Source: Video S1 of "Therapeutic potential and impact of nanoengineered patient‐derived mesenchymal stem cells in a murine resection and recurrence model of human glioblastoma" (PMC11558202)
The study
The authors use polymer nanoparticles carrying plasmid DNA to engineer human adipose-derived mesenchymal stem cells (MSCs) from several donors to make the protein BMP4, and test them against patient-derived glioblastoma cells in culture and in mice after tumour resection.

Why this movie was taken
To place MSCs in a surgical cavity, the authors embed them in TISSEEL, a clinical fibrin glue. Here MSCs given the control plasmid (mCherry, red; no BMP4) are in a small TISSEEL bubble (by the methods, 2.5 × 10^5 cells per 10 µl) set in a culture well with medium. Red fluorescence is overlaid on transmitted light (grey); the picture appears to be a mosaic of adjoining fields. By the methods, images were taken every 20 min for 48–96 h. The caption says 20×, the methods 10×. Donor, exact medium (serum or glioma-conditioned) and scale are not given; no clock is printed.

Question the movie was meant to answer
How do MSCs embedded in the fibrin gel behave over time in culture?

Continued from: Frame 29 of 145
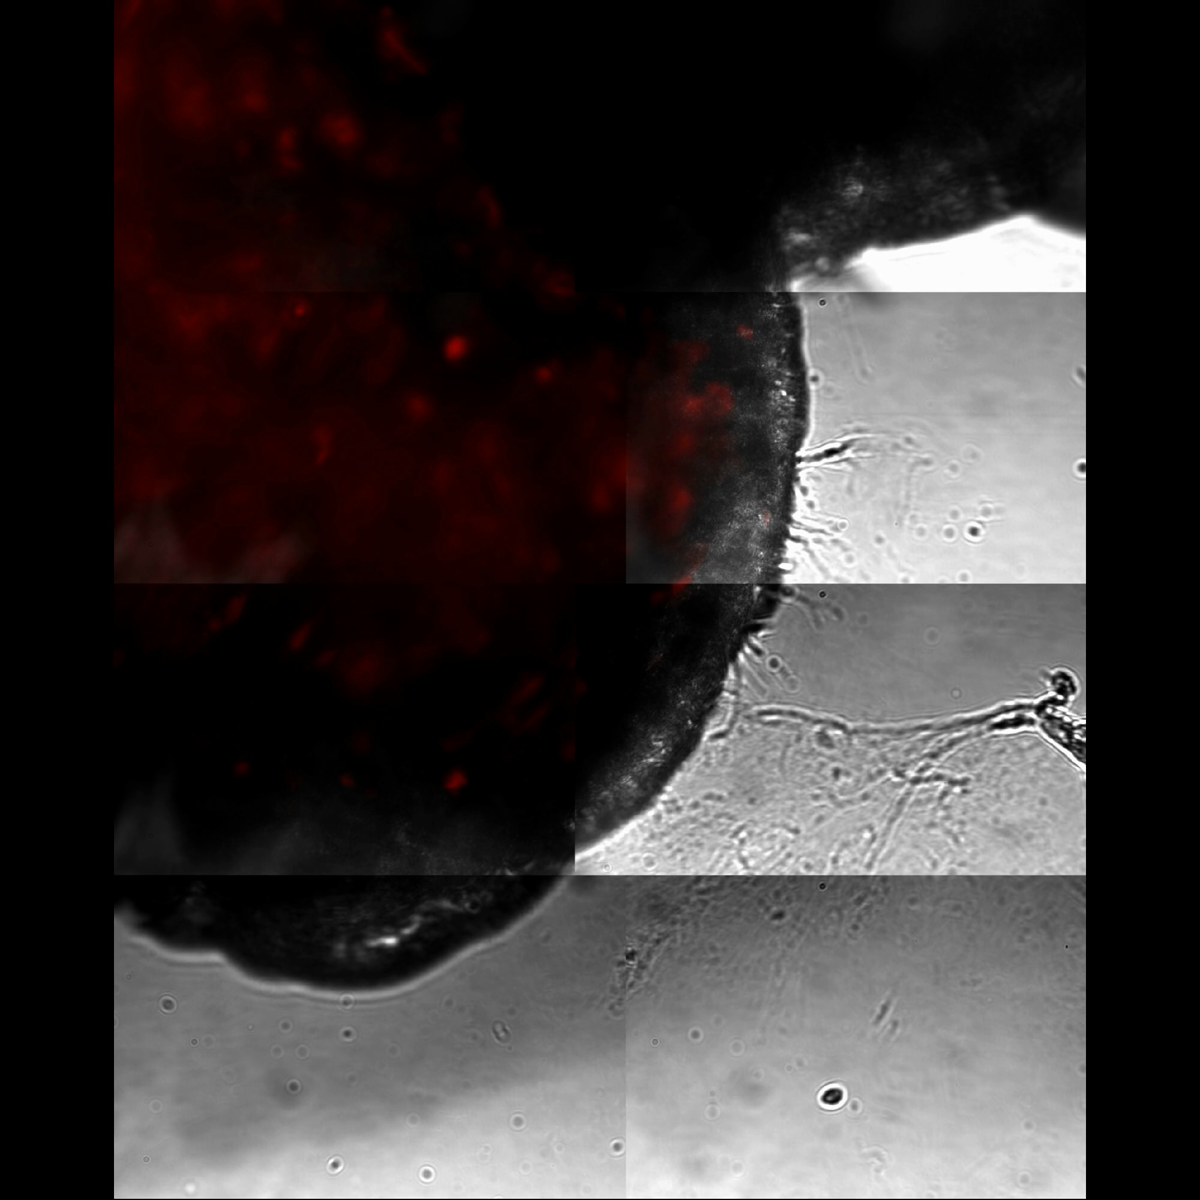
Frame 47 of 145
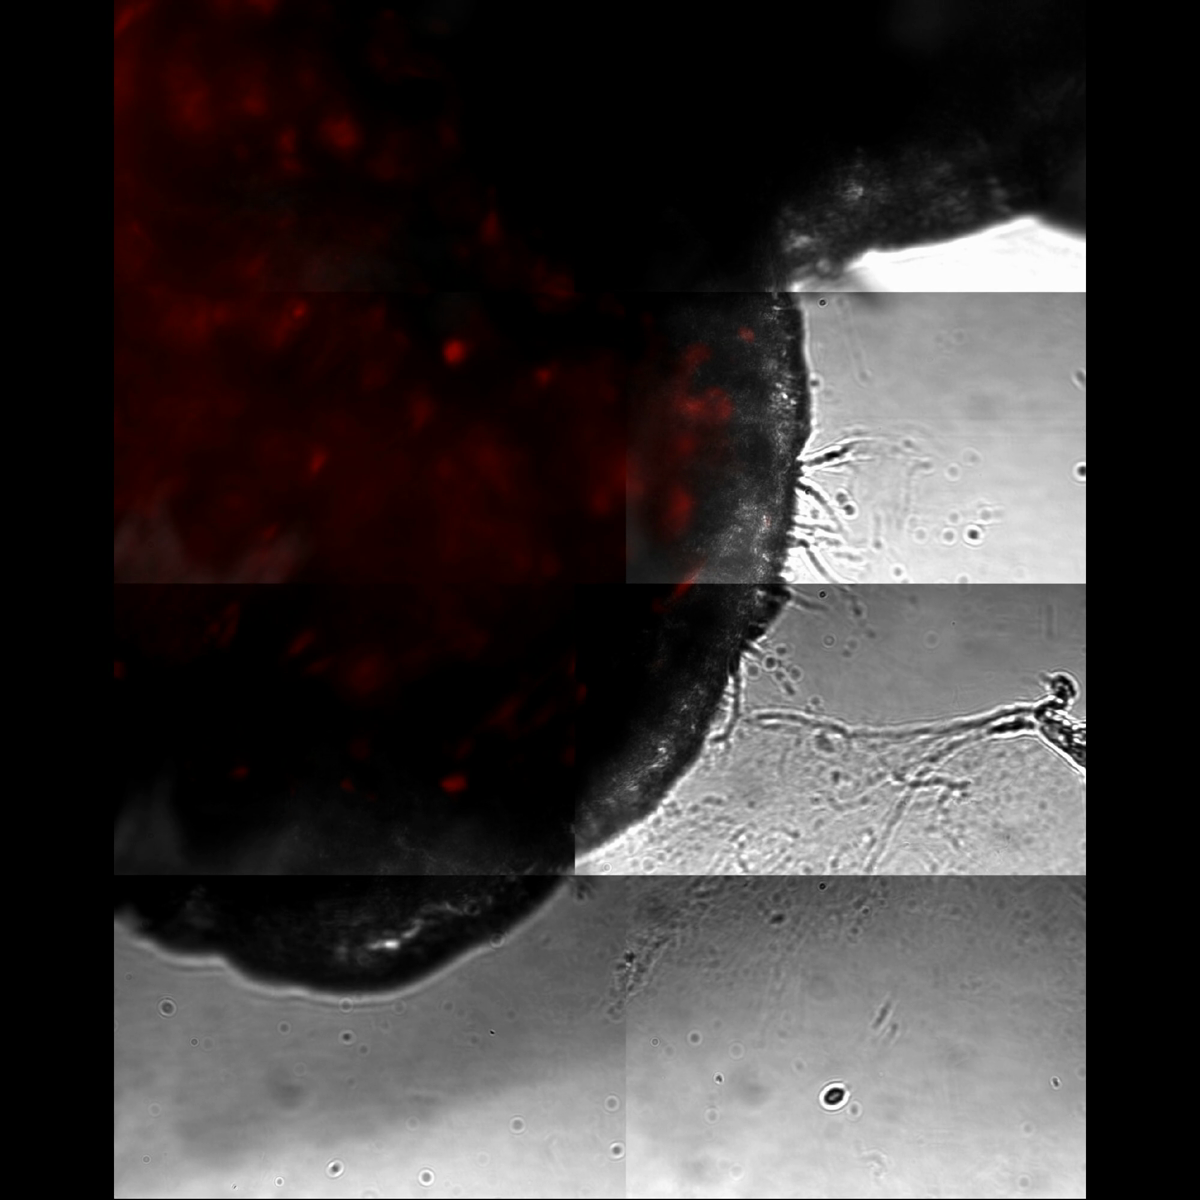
The MSCs appear to be pushing farther out of the clot, over what the methods suggest is about 6 h. Along the active flank, slender processes lengthen, curve and fan apart, while the rim behind them neither recedes nor pulls in. Growth without loss of gel again favours actin-driven protrusion, probably with fibrin cut only locally around each cell.

Dark, rounded bodies gather among the outer processes from about a third of the way through and persist. They could be swollen tips, small cell bodies or caught debris; none carries visible mCherry, so escape of a labelled cell is still unproven.

Inside, one labelled cell near the flank sharpens into a slim spindle pointing obliquely at the rim, as expected of a polarised MSC gripping fibres, although it has not crossed. Late on, a small tuft appears at the previously smooth lower margin, so that region may be slower rather than closed to escape, as I had implied.

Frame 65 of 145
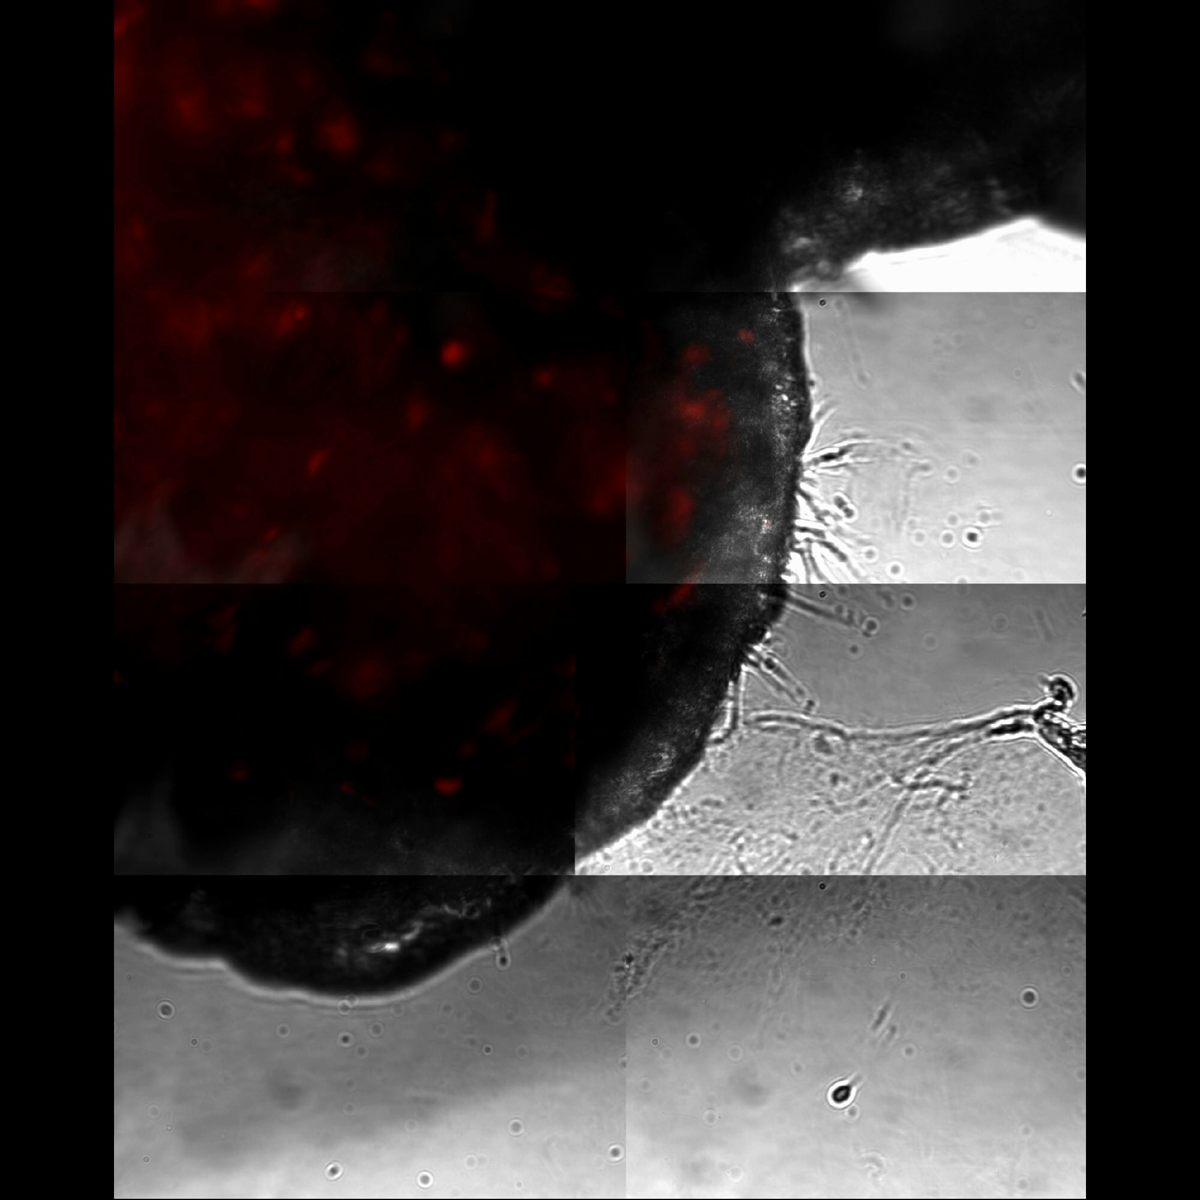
Cells at the active flank keep extending out of the clot, probably as MSC protrusions, over what the methods suggest is about 6 h. Below the main cluster the outgrowth already advances and withdraws: a row of rounded bodies stretches outward for the first half, draws back toward the rim, then gives way to a straight process that reaches the same distance again, with a second, fainter one alongside. Its tip meets a small round bead that stayed beside the strand while the process was withdrawn, so the bead may be a fragment left behind or debris the tip touches. A longer, straight process lies just above. Repeated extension along one line makes stray debris less likely for the row, which was probably swellings on a process, and suggests it has something to grip, perhaps a thin, clear fibrin layer or the floor.

The rim holds its shape, and the outgrowth still lacks visible mCherry. The labelled spindle near the flank blurs without crossing. At the lower margin, the tuft lengthens into fine processes that blur but persist, and a short stalk with a rounded end appears farther along, so this margin is now sprouting too.

The isolated floor body rounds up, then late on shows a thin tail. It may be a living cell beginning to spread, although debris catching on a strand remains possible.

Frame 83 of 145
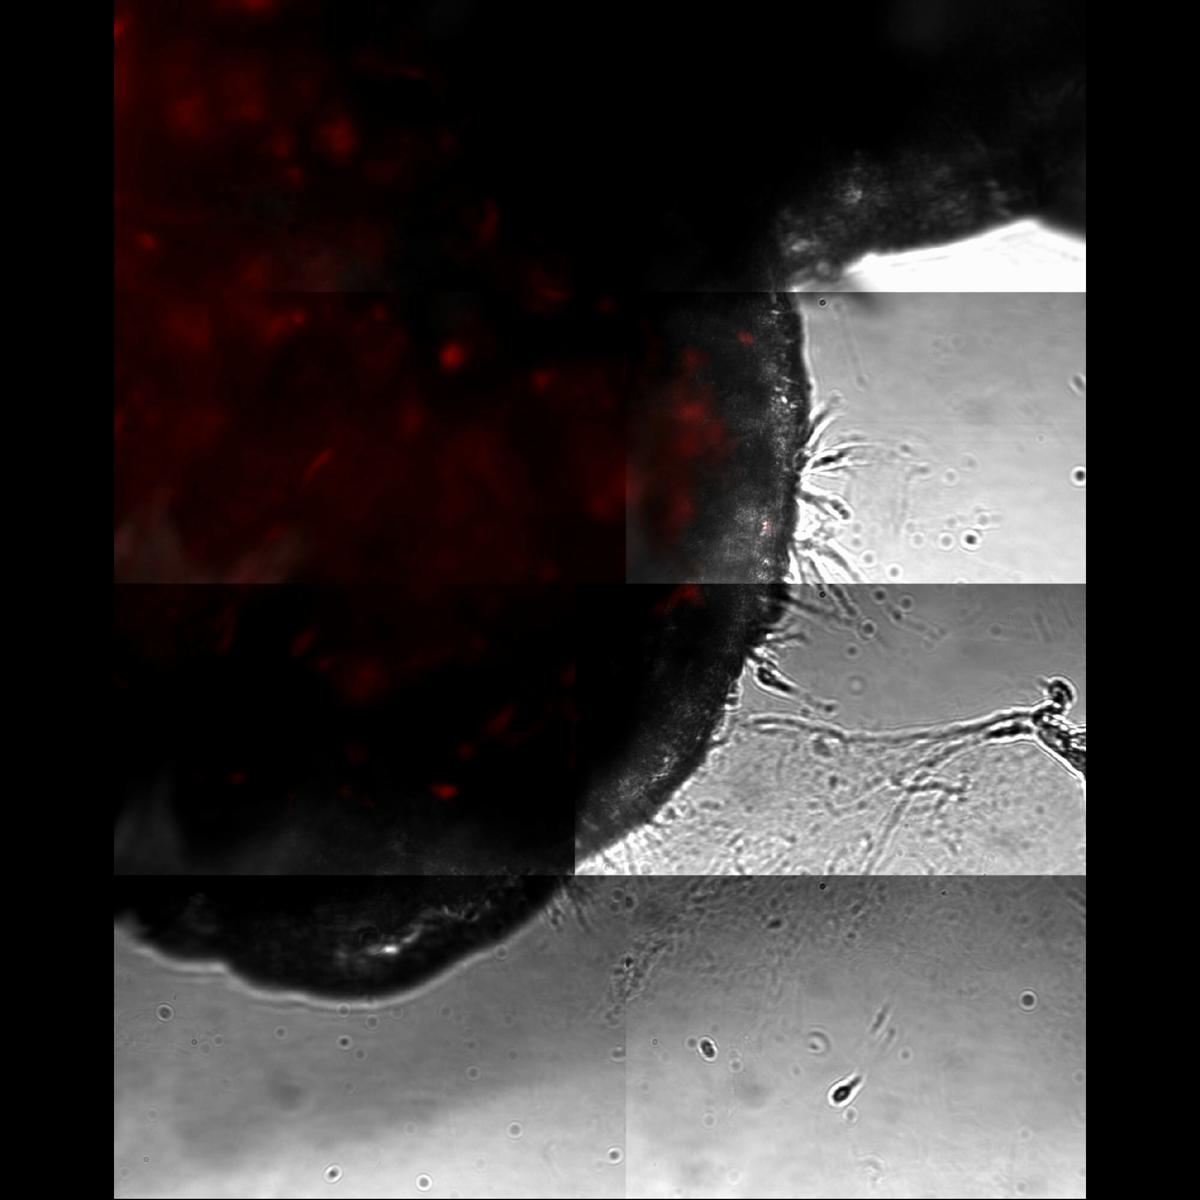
One cell may now be moving its body out of the clot rather than just reaching out, over what the methods suggest is about 6 h. Below the main cluster, the straight process draws back early, leaving its tip bead by the strand. The fainter process beside it then thickens at the rim into a dark, tapered spindle, which slides outward with a thin, beaded process ahead of it. That is what a migrating MSC would look like as its body follows its leading protrusion through a gap in the fibrin. It carries no visible mCherry, so its identity is inferred.

The outgrowth is plainly reversible, which argues further against passive fibrin fibres. A process running down beside the rim withdraws early and bunches into a dark, rounded body there, while a new fan spreads at the upper end of the flank. At the lower margin, the stalk lengthens for hours and then disappears, by retraction or detachment, and fine spikes emerge nearby. The rim still holds.

On the floor, the isolated body's tail is nearly lost midway and returns, favouring a living cell. A second compact body appears midway and stays; its origin is not visible.

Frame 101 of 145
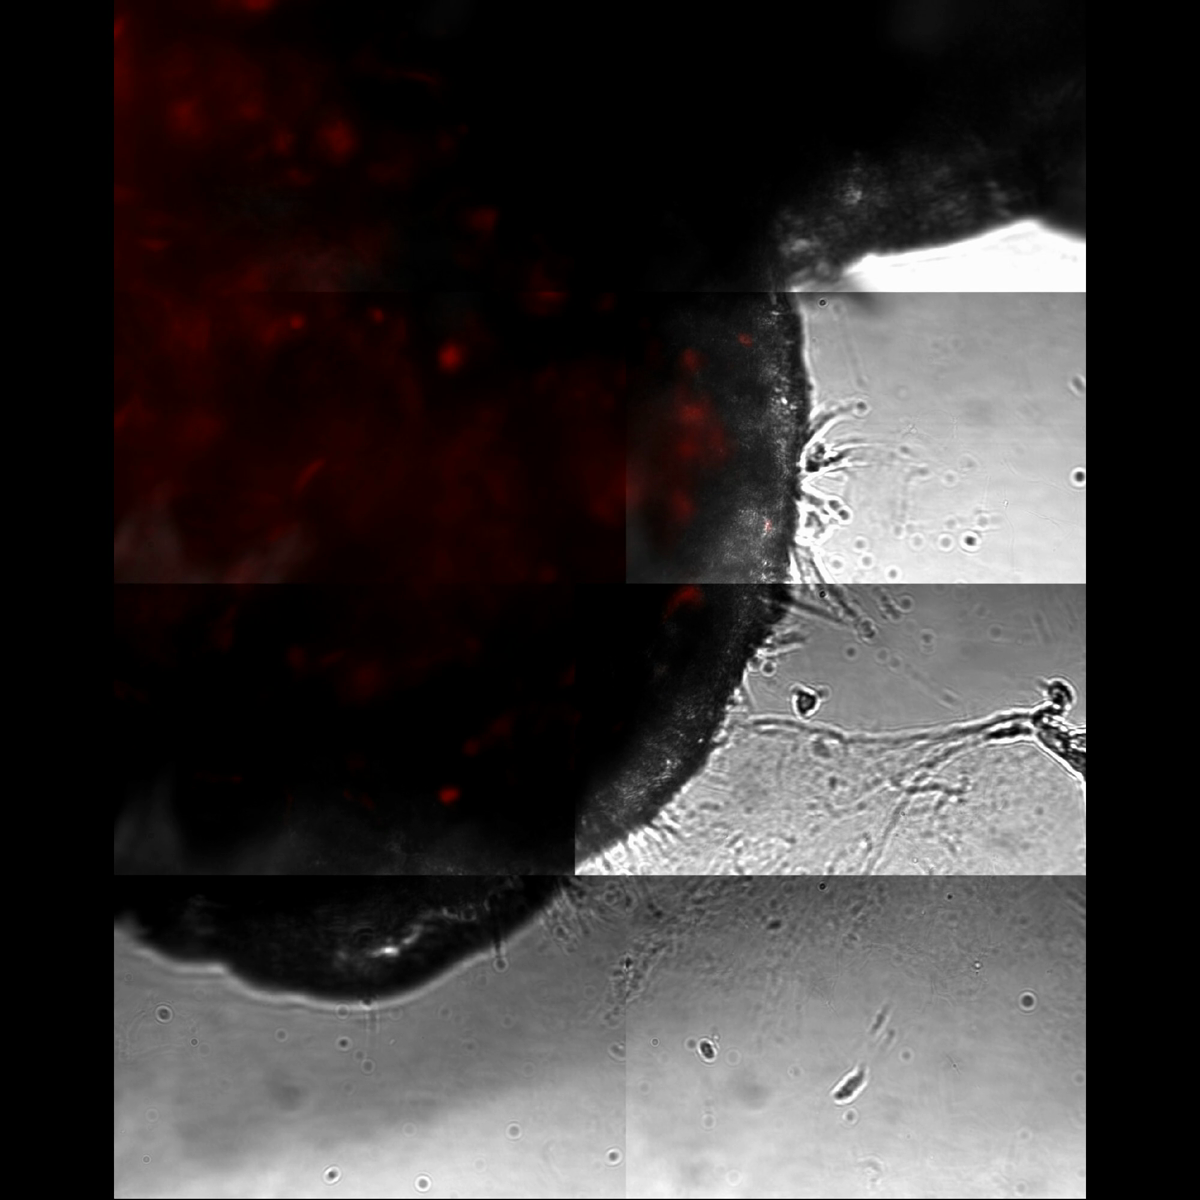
A whole cell has now left the clot, the clearest escape so far. Over what the methods suggest is about 6 h, the spindle below the main cluster slides out behind its leading process, and its rear frees from the rim by about a third of the way through. The process then shortens into the body, leaving a small bead at its tip, and the body rounds up by about two-thirds and stays more than a body length from the fibrin, turning slightly angular. Probably actomyosin pulled the rear free, then the cell lost its grip ahead; preparation for division or early injury are alternatives. It shows no visible mCherry, so calling it an MSC remains an inference. The rim behind shows no visible breach, favouring a narrow, locally opened path.

Late on, dark, rounded bodies thicken within the main cluster, perhaps more cell bodies emerging. At the lower margin a knobbed stalk regrows where the earlier one was lost, the spikes lengthen, and a faint, beaded process reaches out from the stretch that had stayed smooth, so outgrowth now spans more of the rim. On the floor, the tailed body lengthens into a spindle, strengthening the case for a living, spreading cell.

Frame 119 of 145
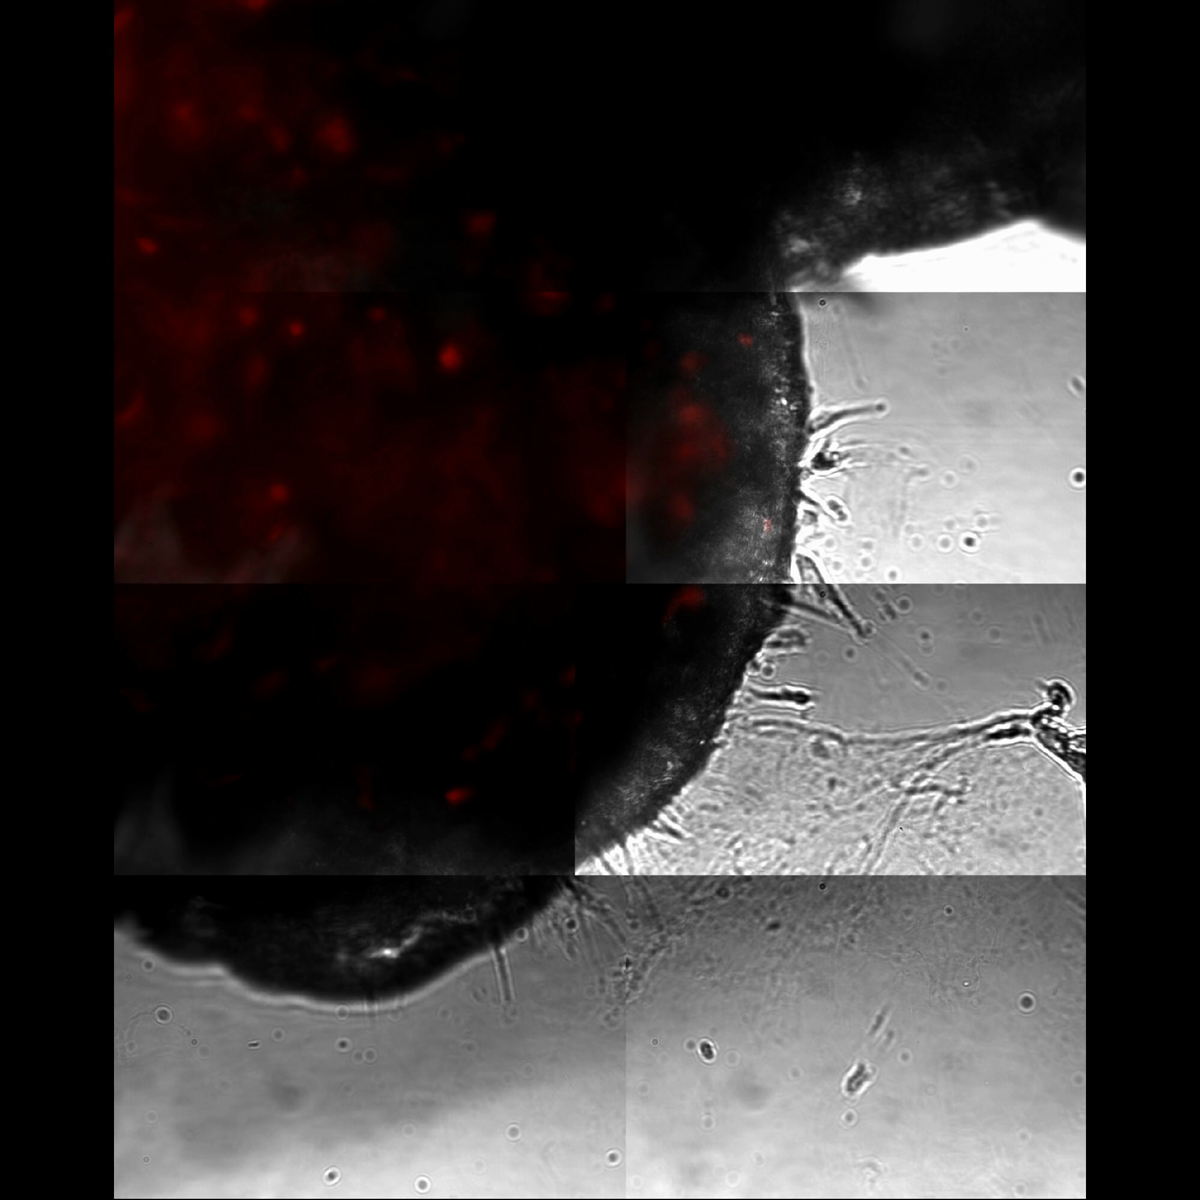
The escaped cell is alive and reaches back toward the clot, over what the methods suggest is about 6 h. It changes shape throughout the first half, and a cleft divides it into two lobes about midway. The lobes draw together again, then one compact body sends a thickening process toward the rim and the whole stretches into a spindle almost touching the fibrin. Such vigorous shape change makes early injury less likely. Division stays open: rounding and a cleft would fit it, but no separate daughter is visible yet. Adhesion, perhaps to fibrin or a residual tether, is probably easier on the clot side, so leaving the gel does not commit a cell to moving away.

Deep inside, a labelled spindle rounds up within one 20-minute step, brightening as it does, and stays round for the last third. That is how an adherent cell enters mitosis, although detachment before death can look alike.

Outgrowth spreads meanwhile. At the upper end of the flank, the fine fan gives way late to one stout, straight process, probably a cell body following its protrusions. At the lower margin, the stalk lengthens into a straight process that persists, beside more spikes. None shows visible mCherry. The floor spindle shortens but broadens and loses contrast, as a flattening cell would.

